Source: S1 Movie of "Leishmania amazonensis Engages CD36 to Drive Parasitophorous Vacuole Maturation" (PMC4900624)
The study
The authors look for host factors that affect infection by this parasite, using adult Drosophila and mammalian cells. Inside mammalian cells the amastigote form of the parasite lives in a membrane-bound compartment, the parasitophorous vacuole.

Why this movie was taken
To follow endocytic vesicles, CD36 and parasites together in living cells. Human 293T cells overexpressing mCerulean3-CD36 (blue) were infected with GFP-expressing amastigotes (green) for 24 h according to the caption and methods (the main text says 6 h). They were given pHrodo Red Dextran (red) for 15 min and washed, and filming began at once. This dextran is taken up by endocytosis and becomes brightly fluorescent in acidic compartments, so it marks late endosomes and lysosomes. Single-panel confocal time-lapse at 34°C; the printed clock runs from 00:00 to 16:16, apparently min:s, or about 4 s per frame (the methods say 3 s). Objects can move in and out of focus. Scale bar 5 µm.

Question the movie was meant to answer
Where do the dextran- and CD36-labelled structures lie relative to the parasites and their vacuoles, and how does the distribution of each signal behave over time?

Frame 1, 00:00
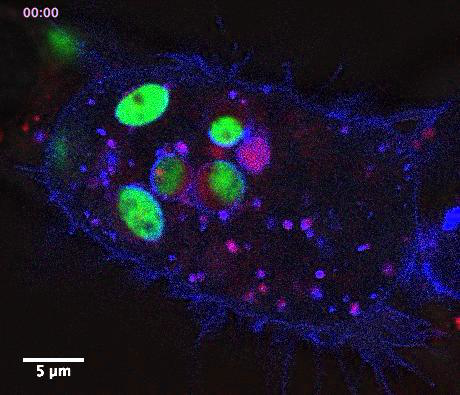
The host cell is running its endocytic pathway around several living Leishmania amastigotes. Normally, endosomes carry fluid and membrane inward, acidify and fuse with lysosomes. A parasitophorous vacuole taps into this traffic, since fusion supplies it with membrane and lumenal cargo. CD36, a scavenger receptor, can report the membrane side of this exchange, and acid-sensitive dextran the contents.

CD36 outlines the plasma membrane and its fine protrusions, and it also sits on many small vesicles, a good number of them carrying dextran. The overlap shows that CD36 already reaches acidic endolysosomes, although overexpression may exaggerate its spread. Five GFP-positive parasites are in focus inside this cell, and their vacuoles differ. Two dimmer parasites near the centre lie inside CD36-bearing rims, with faint dextran in the space beside them, so these vacuoles have probably already fused with dextran-loaded endosomes and are acidic. The round and elongated parasites show little visible lumen, and CD36 lies along only part of their edges, though channel offset could contribute to those thin crescents. The brightest parasite also lacks a visible lumen, but CD36 surrounds its whole outline and overlies its body, so it probably sits in a tight vacuole that the focal plane partly grazes.

A large dextran- and CD36-positive compartment abuts the round parasite, and smaller vesicles touch the central vacuoles. Contact is not fusion; the coming frames can test whether these vesicles deliver their contents and whether CD36 stays evenly spread on the vacuoles.

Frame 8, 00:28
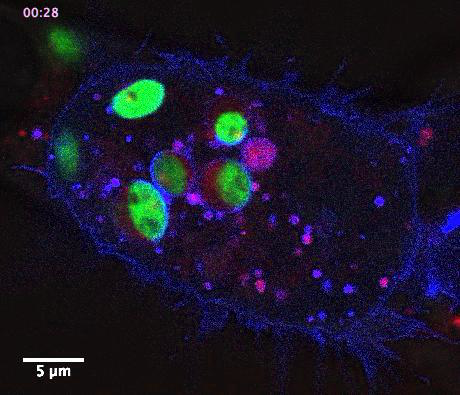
The host cell keeps reshuffling its small endosomes while its parasitophorous vacuoles stay nearly in place. Dextran- and CD36-bearing vesicles change position between successive frames, probably through microtubule motors as well as diffusion, though some simply leave focus. One bright vesicle settles between the central vacuoles, and the large dextran compartment remains separate beside the round parasite. No fusion is seen.

CD36 is not evenly spread on the vacuoles. In both central ones it is stronger where the parasite lies against the membrane, opposite the dextran-filled lumen. The elongated parasite beside them now shows the same polarity, with CD36 along the side facing its neighbour and faint dextran on the other. The round parasite also has faint dextran opposite its CD36 crescent. These crescents face different directions, so a uniform channel offset, suggested earlier, cannot explain them all. CD36 may be retained at the parasite–membrane contact, although two closely apposed vacuole membranes would also add signal at the shared border.

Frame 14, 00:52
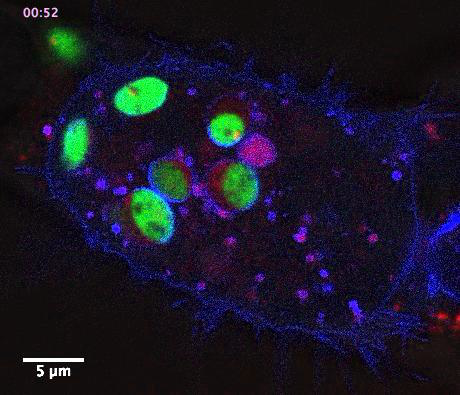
The vacuoles hold their organisation while the small endosomes around them keep exchanging places, so the CD36 polarity is a lasting feature on this timescale. On the central, elongated and round parasites, CD36 still marks the side pressed against the membrane, with dextran-filled lumen opposite. The round parasite's lumen now shows more clearly, probably through a small shift in focus, making it another off-centre parasite in an acidic vacuole.

Dextran- and CD36-bearing vesicles still crowd the central vacuoles, but none visibly merges and no lumen brightens abruptly. The large dextran compartment also stays distinct despite touching its neighbours, so docking alone is not delivering its contents.

A sixth parasite, near the plasma membrane, sharpens gradually into focus. Like the brightest parasite it shows no obvious lumen, and CD36 overlies its body, whereas the brightest one has a clear rim all the way round. Both probably sit in tight CD36-bearing vacuoles without a polarised crescent, so vacuoles within one host cell seem to differ. Small dextran-channel spots keep their place in the brightest and round parasites; these could be cargo in acidic parasite organelles such as megasomes, but autofluorescence is possible.

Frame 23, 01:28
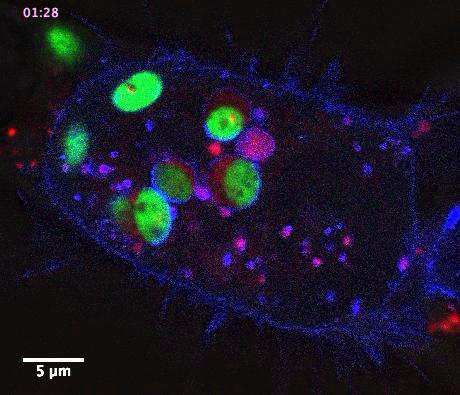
A dextran- and CD36-bearing vesicle now holds lasting contact with the parasitophorous vacuoles. From about 01:04 it stays wedged between the two central vacuoles while vesicles elsewhere move on, which suggests tethering or crowding between two slow neighbours. It has not emptied, and neither lumen brightens, so prolonged contact still isn't visible fusion.

At 01:28 a vesicle rich in dextran but with little CD36 appears at full brightness beside the round parasite. A similar one was there at 00:08–00:16 and then lost, and this one comes back within a single 4 s frame, so it may be one endosome moving through the focal plane rather than a new arrival. Acidic endosomes therefore differ in membrane makeup, and those meeting vacuoles need not all bring CD36.

The round parasite's lumen looks larger and carries a faint CD36 rim, much weaker than the crescent where the parasite sits. CD36 thus seems enriched at the contact side rather than confined to it. Changing focus probably explains the apparent growth: the peripheral parasite is fading from view, while another gradually emerges beside the elongated parasite's dextran-filled lumen. Whether those two share a vacuole is unclear.

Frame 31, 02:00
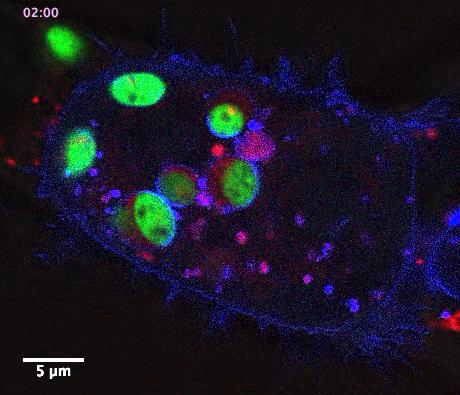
A second endosome has joined the vesicle wedged between the two central vacuoles, yet the two keep separate identities. The newcomer, rich in CD36 and poor in dextran, approaches by about 01:40, then presses against the dextran-bearing vesicle so closely that they look like one elongated body at 01:48. By 02:00 they are distinguishable again, which argues against full fusion; brief exchange through a small pore remains possible, but contact alone would look the same. Neither vacuole lumen brightens. Another CD36-rich vesicle lodges between the round parasite and the large dextran compartment, so vacuole junctions seem to hold mobile endosomes, by tethering or simply by crowding.

The brightest parasite turns its long axis by roughly 20–25°, and a dark internal region comes into view. Amastigotes barely swim, so it is probably being rolled passively along with its snug vacuole. The peripheral parasite drifts in and out of focus; when sharp, it has CD36 over its body and at both ends, with a faint dextran-channel spot near one end, so its membrane is not visibly polarised like that of the central vacuoles.

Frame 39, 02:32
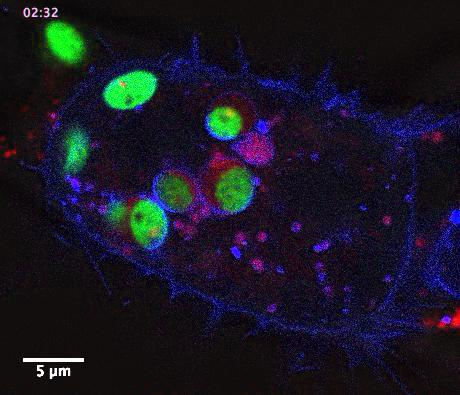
The right-hand central parasite rolls inside its vacuole while a neighbouring acidic endosome changes shape, so the first apparent fusion here is ambiguous. The dextran-rich, CD36-poor vesicle seen at 01:28 drops from view at 01:36–01:40, returns at 01:44 and stays compact and bright until 02:20. By 02:28 its sharp spot has gone, and a dimmer, dextran-filled bulge joins the vacuole lumen at the same place; the lumen beside it looks somewhat brighter. A pore opening within seconds would fit. But the parasite has turned by about 30° since 01:28, swinging its lumen toward that vesicle, and the vesicle has already vanished once and come back. It could therefore have flattened or slipped out of focus, so persistence of the bulge matters. If it fused, it brought mainly lumenal cargo and little CD36.

The neighbouring large compartment tapers toward the bulge but remains separate.

The endosomes wedged between the central vacuoles take another course: the dextran-bearing one appears to slip out toward a loose cluster below, leaving the gap without a bright vesicle. Their hold was therefore temporary, and fusion there remains unproven.

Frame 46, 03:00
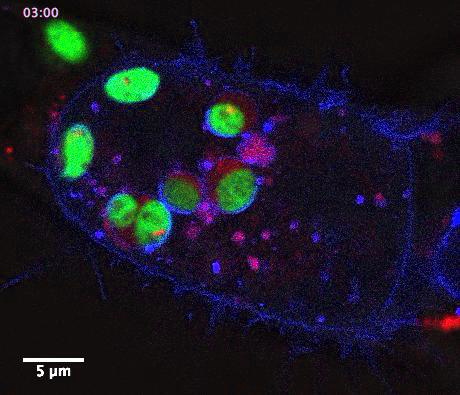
The proposed fusion at the right-hand central vacuole now looks doubtful. Its dextran-filled bulge lasts until about 02:40, but at 02:44 a compact, fully bright dextran vesicle sits just outside the vacuole again, and it fades within one frame at 02:56. If this is the same endosome, it had deformed or left focus rather than emptied; a second vesicle is also possible. The lumen shows no clear step in brightness as it fades, so loss of focus explains this at least as well as delivery.

The parasite beside the elongated one comes into focus, and the two probably share a vacuole. Each carries CD36 on its outer side, with dextran between and below them and no visible CD36-bearing partition. Both thus seem attached to opposite walls of one acidic lumen, although a CD36-poor partition could go unseen.

From about 02:40, a CD36-rich, dextran-poor vesicle stays against the elongated parasite's CD36 crescent. It could supply membrane there, but remains distinct. Dextran- and CD36-bearing endosomes also refill the junction between the central vacuoles.

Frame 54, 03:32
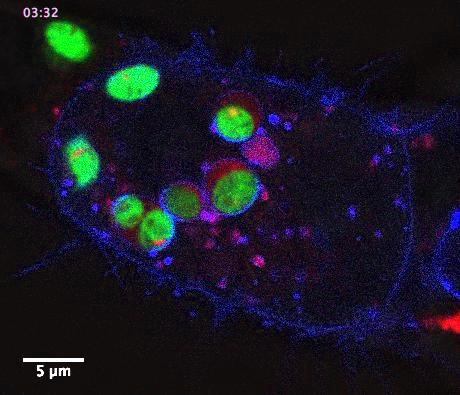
The disputed vesicle's site beside the right-hand central vacuole stays empty, and a different endosome docks on the vacuole's far side. From 03:04 a compact, dextran-rich vesicle lies at that parasite's outer edge, away from the nucleus and next to the CD36 crescent, and it is still there at 03:32. It is more than 4 µm from where the disputed vesicle vanished about 10 s earlier, across the whole vacuole, so it is probably not the same one; where that one went is unknown. The parasite has now rolled by about 45° since 01:28, bringing its lumen round toward the large compartment. Its lumen gradually looks brighter while the left-hand one narrows. With no abrupt step, rolling and changing focal depth explain both at least as well as delivery.

Between the central vacuoles, several endosomes give way to one compact body carrying both CD36 and dextran. They may have fused with each other or packed together, and some may have left.

The peripheral parasite turns by roughly 20–30°, and its dextran-channel spot sharpens into a transverse band from about 03:12. The band turns with the parasite, so it probably lies in or on it; an internal acidic organelle is possible, but autofluorescence remains an alternative. The CD36 crescents persist throughout.

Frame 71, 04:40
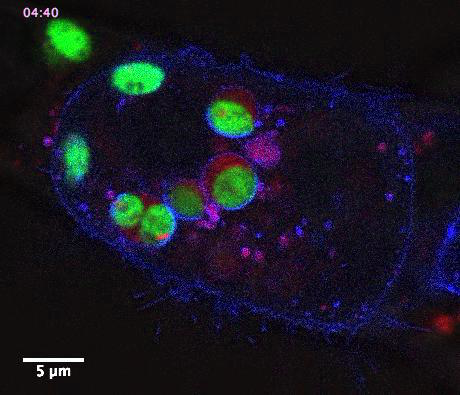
The endosomes between the two central vacuoles are being remodelled rather than absorbed. The compact body carrying CD36 and dextran stretches outward from the junction by 03:56, forms a tail-like strand around 04:08–04:28, then looks lobed and branched at 04:40. Motor-driven tubulation could do this, but so could a chain of packed endosomes, which makes complete fusion into one body less likely.

A dextran-rich, CD36-poor vesicle appears between the round parasite and the right-hand central vacuole by 04:08, brightens at 04:16 and is gone by 04:28, leaving only faint signal. Neither adjacent lumen brightens clearly, so it may have left focus rather than delivered its contents.

The round parasite now presents an oval profile, its CD36 crescent still opposite the lumen, probably because it tilted. The brightest parasite also turns about 20°, while the peripheral one loses its dextran-channel band as it defocuses. The vacuoles partly encircle a vesicle-free region, probably the host nucleus.

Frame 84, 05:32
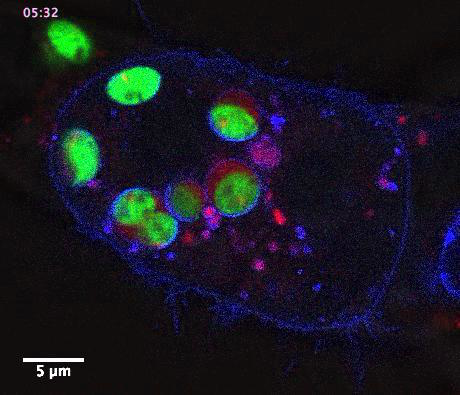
The composite body between the two central vacuoles now comes apart, so it was probably a cluster of endosomes rather than one fused compartment. It is compact until 04:56. From 05:04 a dextran-rich vesicle stands out beside a CD36-rich part, and by 05:24 the two are clearly separate. A tubule splitting could look similar, but the differing contents favour packed vesicles.

A dextran-rich, CD36-poor vesicle reappears by 05:16 between the round parasite and the right-hand central vacuole, then is gone by 05:32. Neither lumen brightens, so this second brief visit fits movement through the focal plane better than delivery. A similar vesicle lingers near that vacuole's outer side from 04:48, without merging.

CD36-rich, dextran-poor vesicles gather beside the paired parasites' CD36-lined wall around 04:56–05:04, then disperse along it. They could supply CD36 there, but none visibly merges. The pair's profiles come to overlap, probably through tilting or focus, since both crescents persist.

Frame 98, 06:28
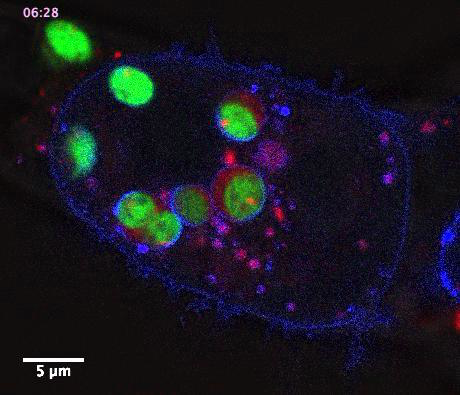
The parasitophorous vacuoles turn individually, and their CD36 polarity turns with them. The right-hand central parasite rolls back by about 30°, so its lumen swings from above it toward the nuclear side while CD36 stays stronger on the parasite's side. The round parasite and its crescent turn the other way by about 20°, so stage drift or whole-cell rotation cannot explain both. Either each vacuole rolls as a unit, or CD36 follows the parasite–membrane contact. The brightest parasite also turns gradually, by about 35°.

A bright dextran spot appears within the right-hand central parasite's outline between 05:32 and 05:44, on the side away from its lumen, and stays to 06:28. It could be cargo taken into an acidic parasite organelle, or a pocket of lumen turned into view as the parasite rolls.

The dextran-rich vesicle between the round parasite and the right-hand vacuole is back by 05:40, dims at 05:52, then flickers on and off until 06:28. If it is one endosome, its disappearances are focal, and it remains undelivered despite long contact.

As the peripheral parasite defocuses, CD36 signal still overlies its profile, probably a grazing section through its vacuole membrane. Between the central vacuoles, mixed endosomes remain clustered without visible fusion.

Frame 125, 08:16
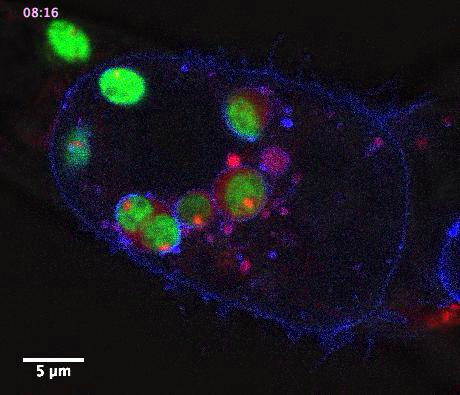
The large CD36- and dextran-positive compartment meets another endosome without visibly keeping its cargo. A dextran-rich vesicle touches its side away from the nucleus by 06:48, stays through 07:40, and is no longer distinct at 08:00. The compartment then looks more compact, but its summed dextran, slightly more than a tenth higher while the vesicle was attached, is back at its earlier level. The vesicle therefore more probably left, or left focus, than delivered its contents.

The right-hand central vacuole gains dextran slowly instead. The adjacent vesicle vanishes at 06:32 and a bright one is back at 08:04, either the same one or a replacement, yet the vacuole's mean dextran signal climbs by about a quarter over the whole interval with no jump at either moment. Many small deliveries, further acidification or a slow change in focus fit better than one fusion. The dextran spot within this parasite's outline also brightens.

Dextran-channel spots emerge in the left-hand central parasite and in one of the pair around 08:00, while the round parasite loses its own, so focus or rotation explains them better than sudden uptake. The brightest parasite rocks back and forth, consistent with passive jostling. CD36 crescents persist on the round and paired parasites but weaken on the right-hand central one.

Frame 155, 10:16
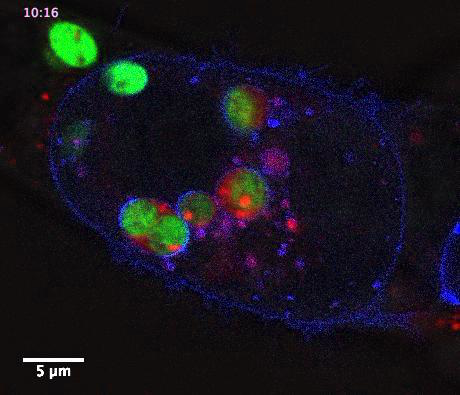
The right-hand central vacuole keeps filling with acidic dextran signal, but no single fusion accounts for it. The dextran-rich vesicle on its nuclear side stays docked until 09:12 and is gone in the next frame. The vacuole's mean dextran rises by over a third between 08:16 and 10:16; more than half of that comes before the vesicle leaves, a bright lumenal patch is already there at 08:40, and no step marks the disappearance. Gradual loading by several endosomes or progressive acidification fits this better. Rolling and focus also contribute: the parasite turns by about 45°, carrying its lumen further along the nuclear side, and its GFP drops by nearly a fifth while the paired parasites barely dim, so the plane is probably shifting from parasite to lumen. Mean dextran in the paired and round parasites' vacuoles changes little. The signal is patchy, so some could be vesicles lying against the vacuole.

The large compartment shows no growth. In the left-hand central parasite, the dextran-channel spot swings several tens of degrees toward the paired vacuole, probably as the parasite rolls. CD36 crescents persist on the paired parasites and, more faintly, on the round one, so membrane and cargo remain differently distributed.

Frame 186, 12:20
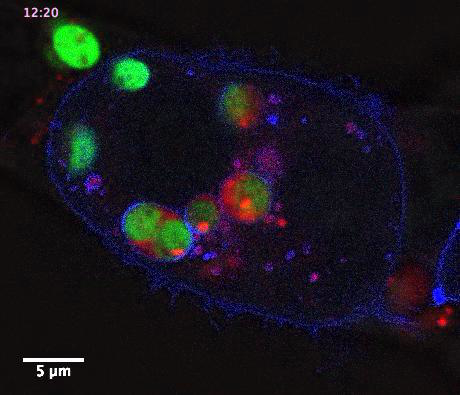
The right-hand central vacuole keeps its acidic cargo and nears a plateau. Its mean dextran signal rises only about another tenth in these two minutes and, from about 11:40, looks less patchy, forming a broad crescent on the nuclear side, as expected of cargo filling one lumen. The signal also stays high as the peripheral parasite returns to focus at 12:20, so a simple whole-field focus change is not enough to explain it, though the opening of a pore was never seen.

The round parasite fades much faster in GFP than the paired parasites, and its CD36 crescent thins to a faint rim on the nuclear side, so this vacuole is probably leaving the focal plane. As it does, a dextran-rich patch comes into view at its end facing the right-hand vacuole.

From 12:00, an endosome beside the peripheral parasite resolves a CD36 rim around a dextran core, separating membrane from contents. The paired parasites keep their outer CD36 crescents.

The left-hand central parasite's dextran spot swings back by roughly 50° and ends at its edge, so it could be lumenal cargo or an adjacent vesicle rather than a megasome.

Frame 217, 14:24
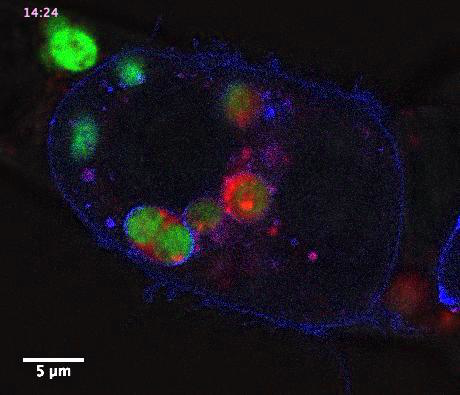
The right-hand central vacuole still holds its acidic cargo, but the plane is now slicing it differently. Its dextran, mostly on the nuclear side at 12:20, wraps around more of the parasite by 14:04–14:24, and its mean signal rises by about a fifth. Over the same time this parasite's GFP falls by nearly a fifth, against about a twentieth in the paired parasites, and the vacuole's CD36 outline narrows slightly. That fits the focal plane moving from the parasite toward surrounding lumen, or a tilting parasite; further delivery is possible, but no vesicle visibly enters. The brightest parasite inside the cell also shrinks to a small, dim profile, as expected if it is leaving the plane.

Contact elsewhere remains non-committal. A dextran-rich endosome near that vacuole's outer side stretches into a short rod from 13:20 to 14:04, then appears shorter and dimmer. It may be tubulating, or two vesicles may have lined up. A CD36-rich vesicle near the paired parasites' crescent stays there from about 13:00 to 14:04, but is separate at 14:24.

The left-hand central parasite's dextran spot lies within the CD36 rim at 12:40, favouring lumenal cargo, then largely fades by 13:15 without the lumen brightening, so rotation or focus probably hides it.

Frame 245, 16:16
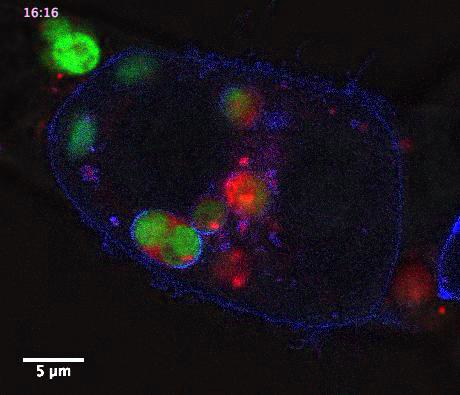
The right-hand central vacuole retains its acidic cargo to the end. Its dextran no longer wraps evenly around the parasite but gathers again on the nuclear side, so the earlier wrapping was more likely tilt or focus than further delivery. The mean signal still rises slightly, but the CD36 outline shrinks from about 3.9 to 3.6 µm across, so the summed dextran does not rise, which fits an increasingly off-centre slice. A dextran spot persists over the parasite; an internal acidic organelle or overlying lumen could produce it. A dextran-rich vesicle reappears just outside, at the junction toward the round parasite, without merging.

In the left-hand central vacuole, the spot returns at the parasite's edge from about 15:00, dims around 15:52 and brightens again, still against the CD36 rim. Such flicker suggests focus or rotation rather than repeated delivery. A separate, diffuse dextran compartment between the vacuoles and the plasma membrane fluctuates similarly.

CD36 crescents remain clear on the paired parasites, flanking the dextran-filled lumen. The left-hand central vacuole keeps a weaker rim, strongest beside the pair, and the round vacuole, now out of focus, only a faint arc. CD36 polarity is thus lasting where the membrane stays in view. Endosomal delivery probably loads these vacuoles, but no fusion pore was seen, and how the polarity arises remains unresolved.

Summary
The host cell carries acidified endocytic cargo in small vesicles around several parasitophorous vacuoles, which probably draw membrane and contents from this traffic. At 00:00, CD36 marks the plasma membrane, many small vesicles (some with dextran) and vacuole rims. By 02:00, CD36 crescents lie where parasites press against the vacuole wall, with dextran-filled lumen opposite; the brightest parasite instead has CD36 all round and no visible lumen. Vacuoles roll independently: around 06:28 two turn in opposite directions, and CD36 stays stronger on the parasite's side. Endosomes gather at vacuole junctions for seconds to minutes without visibly merging. One dextran-rich vesicle (or a series) beside the right-hand central vacuole vanishes and returns repeatedly between 00:08 and 09:12, often within one 4 s frame, which fits movement through the focal plane better than fusion. That vacuole's mean dextran signal climbs gradually from the first minute, more than doubles by 09:16 and keeps rising, with no step at any disappearance. Gradual delivery or acidification is likely. Later, its parasite loses GFP faster than the paired ones and its outline shrinks, so focal drift contributes increasingly.

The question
Partly answered. Dextran lies in mobile endosomes and in the lumen of several vacuoles, so those vacuoles are acidic and probably receive endocytic cargo (02:00, 04:40, 16:16). CD36 overlaps dextran on some vesicles, but on several vacuoles it concentrates at the parasite–membrane contact, usually away from the main dextran pool. In macrophages, the lysosomal protein LAMP1 is also apparently denser where L. amazonensis posterior poles touch the vacuole membrane (PMC3279510), so the polarity may not be special to CD36. It lasts to 16:16 on the paired parasites' vacuole and, more weakly, the left-hand central one; it fades on the right-hand one, and the round one leaves focus. Dextran rises slightly in the paired and round vacuoles, most of it by about 07:20, and far more in the right-hand central one. The movie does not resolve fusion, show how CD36 becomes polarised or test whether CD36 is needed. Closely packed membranes, overexpression, bleaching and focal drift also limit interpretation.

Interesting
1. The right-hand central vacuole gains dextran while its CD36 rim weakens and evens out (04:40, 08:16, 16:16). CD36 might be removed or degraded as the vacuole matures. Confidence is low: the paired vacuole keeps a strong crescent, which argues against uniform bleaching, but the right-hand vacuole is drifting out of focus. Volumetric imaging with a lysosomal membrane marker, with and without protease inhibitors, would test this.

2. Two parasites appear to share one vacuole, attached to opposite CD36-lined walls with dextran between them; by 08:16 one oval CD36 outline encloses both, with no visible partition (04:40, 16:16). They may be recent division products or result from vacuole fusion. Confidence is moderate to high for sharing, low for origin. Correlative electron microscopy and mixed infection with two parasite colours would help.

3. The left-hand central parasite is dim in GFP from the start, despite a sharp outline. It might be stressed, acidified or simply low-expressing. Confidence in the dimness is fairly high, in its cause low. A viability dye plus a pH-insensitive parasite reporter would separate these possibilities.

